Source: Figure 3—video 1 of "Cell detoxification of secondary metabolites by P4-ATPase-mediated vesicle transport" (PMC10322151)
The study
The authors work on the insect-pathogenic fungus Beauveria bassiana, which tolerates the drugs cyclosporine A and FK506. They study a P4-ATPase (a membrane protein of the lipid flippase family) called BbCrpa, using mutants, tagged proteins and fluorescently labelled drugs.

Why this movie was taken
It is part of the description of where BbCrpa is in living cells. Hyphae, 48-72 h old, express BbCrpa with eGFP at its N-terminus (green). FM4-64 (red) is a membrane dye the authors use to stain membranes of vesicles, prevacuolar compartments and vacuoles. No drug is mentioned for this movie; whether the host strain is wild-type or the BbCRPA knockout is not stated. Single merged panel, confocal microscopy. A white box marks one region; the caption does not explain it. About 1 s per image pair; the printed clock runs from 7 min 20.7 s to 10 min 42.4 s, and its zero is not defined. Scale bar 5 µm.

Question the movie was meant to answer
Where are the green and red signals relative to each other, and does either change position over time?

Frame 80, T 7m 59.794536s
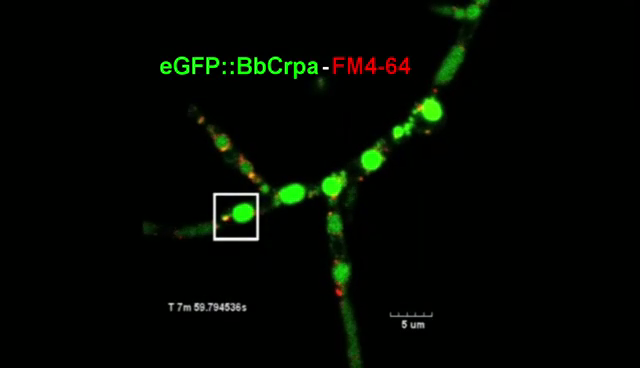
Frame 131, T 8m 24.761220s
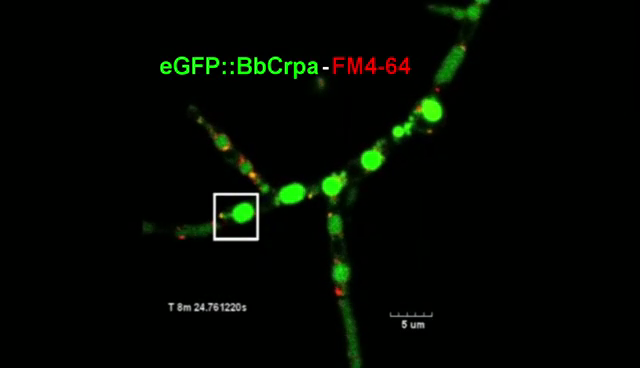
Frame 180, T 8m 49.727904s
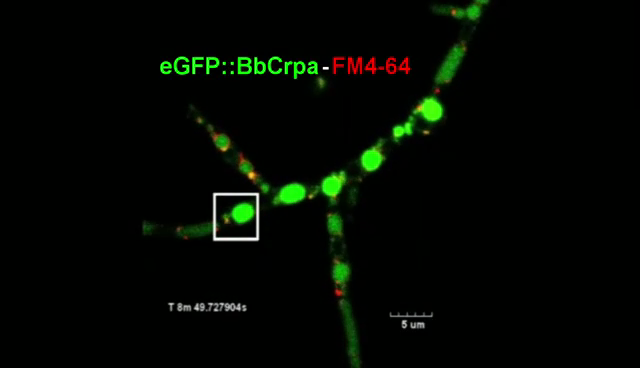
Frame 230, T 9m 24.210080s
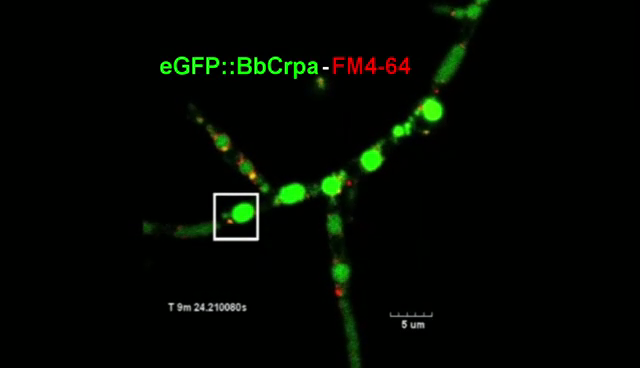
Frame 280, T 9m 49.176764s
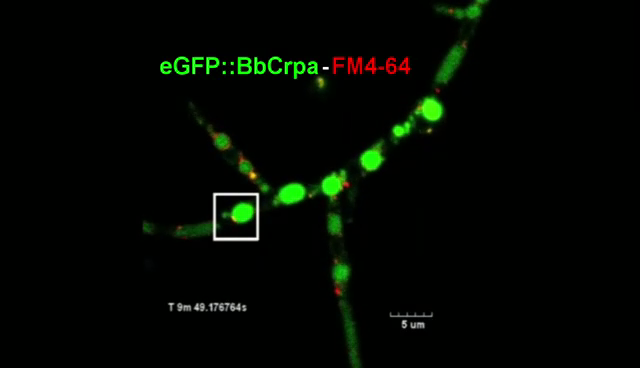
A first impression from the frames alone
A compartment carrying both markers resolves into an eGFP-BbCrpa bud and an FM4-64-richer punctum. Seen: from about frame 45 to 166 a punctum with both markers sits at the end of an eGFP-bearing strand. Around frames 177-188 it becomes an irregular cluster. By frame 199 an eGFP-bearing bud with little FM4-64 stays on the line of the strand, and an FM4-64-bearing punctum with less eGFP lies to the side. Inference: this could be cargo sorting followed by fission, with BbCrpa segregated from endocytosed dye into a tubule or bud, as in recycling or retrograde traffic of a P4-ATPase. The background mentions only relative position, so separation of the two markers within seconds would be new for this protein. The alternative is two separate compartments that overlapped in projection and slid apart.

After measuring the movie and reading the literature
Membrane dot parts from a green strand
In one cell, a small dot carrying both a fungal lipid flippase and a membrane dye leaves the tip of a flippase-bearing strand beside a vacuole within a few seconds; its flippase signal did not measurably drop at the moment of parting, but one flat movie cannot tell two touching compartments from one compartment that breaks.

Whether this is one compartment breaking or two coming apart cannot be settled here: the movie is one optical plane, and unchanged colour is expected from both overlap and fission of pre-segregated domains. This is one event in one cell.

What is seen: beside a large eGFP-filled body lies a short green strand, with a punctum of both markers at its end. Between 8m47.6 s and 8m53.0 s the cluster becomes irregular and two bodies appear; by frames 189-201 they are 6-9 pixels apart. The large body stays still, and the parting is visible in the green channel alone and in the published separate channels. The strand end left behind is poor in dye.

The first reader proposed sorting followed by fission, to be refuted if the punctum lost no eGFP. In raw pixels it looks redder, but strand light mixes into the earlier measurement. With the strand subtracted, its red/green ratio was 1.20±0.13 before and 1.17±0.16 after, in images up to frame 201; synthetic puncta were recovered well. A second strand template gave the same answer, and summed signal was roughly conserved. A green loss of a quarter at the split is therefore excluded.

Against my reading, the punctum becomes redder later, about 1.5-1.6 in frames 205-232. For frames 195-212 the rise is 18% with one template (interval 7-42%) and 4% with the other (-1 to 22%). These frames follow a clock jump of about 13 s over frames 201-207 and lie near the saturated vacuole edge, so slow change, z-movement and fit error cannot be separated. The first reader's colour description is partly right for later frames.

In frames 22-31 an orange punctum already sits slightly off a greenish strand tip, which favours two compartments in contact; I put that at about 0.6. Fission without redistribution is about 0.22 and sorting during the split about 0.1. The names endosome and tubule are inference, as no Rab or sorting-nexin marker was imaged in this movie.

Figure 3K plots this same box, but the text speaks only of transport to the vacuole. The other Figure 3 supplements do not show it. The nearest opened paper describes long-lived yeast endosomes that touch the vacuole and deliver cargo repeatedly; Neo1, another P4-ATPase, is known to be recycled by retromer. What remains is a single example with this protein. The other movie gave no comparable event by eye, but with a different red marker.

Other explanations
1. Fission of one compartment whose dye-poor and dye-rich domains were already segregated: about 0.22. Fits the irregular cluster at 175-184 and conserved signal. Not excluded by any measurement here; the early offset is compatible too.
2. Active sorting of BbCrpa out of the punctum during the split (first reader's model): about 0.1. For: dye-poor bud; redder punctum at 205-232. Against: no green loss at 186-201; no coat marker.
3. Later reddening from gain of dye, decay of eGFP, z-movement or fit error at the vacuole edge: addresses only the late change and cannot be separated.
4. Compression, drift or a field-wide focus change producing the parting: <0.05. It is seen in the green channel and published separate channels, and the adjacent body is stable.

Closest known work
Nearest opened paper: PMC7338053, yeast prevacuolar endosomes that persist, connect to vacuoles by tubules and are proposed to deliver by kiss-and-run; fission and homotypic fusion are cited from earlier work. Same: persistent punctum beside a vacuole. Differs: cargo, organism, 4D imaging. Left as new: only one instance of a P4-ATPase strand and a dye-bearing punctum parting, in B. bassiana.
PMC10322151 (source, opened): same event plotted in Figure 3K, read as delivery.
PMC10124863 (opened): Neurospora prevacuolar compartments of vesicles/tubules change shape in seconds; no P4-ATPase.
PMC8504969 (opened): SNX-BAR/Vps1 recycling tubules; GFP-Neo1 accumulates on the vacuole membrane in vps35Δ. It has the genetics this movie lacks.
PMC6527245 (opened): FgNeo1 traffic between Golgi and endosome/vacuole; no such parting in the passages read.
PMC6137200 (abstract in search only): SNX3-retromer with ATP9A.

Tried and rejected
First tracking script ran out of memory, rerun on a crop. First crop of video 2 missed the puncta, corrected. Raw aperture R/G alone was rejected as evidence of green loss because of strand light. A single template was not enough, so a second template, a block bootstrap and a template-free sum were added. My first estimate of about 0.8 for two compartments was lowered because the colour test does not exclude fission without redistribution and because later frames are redder.

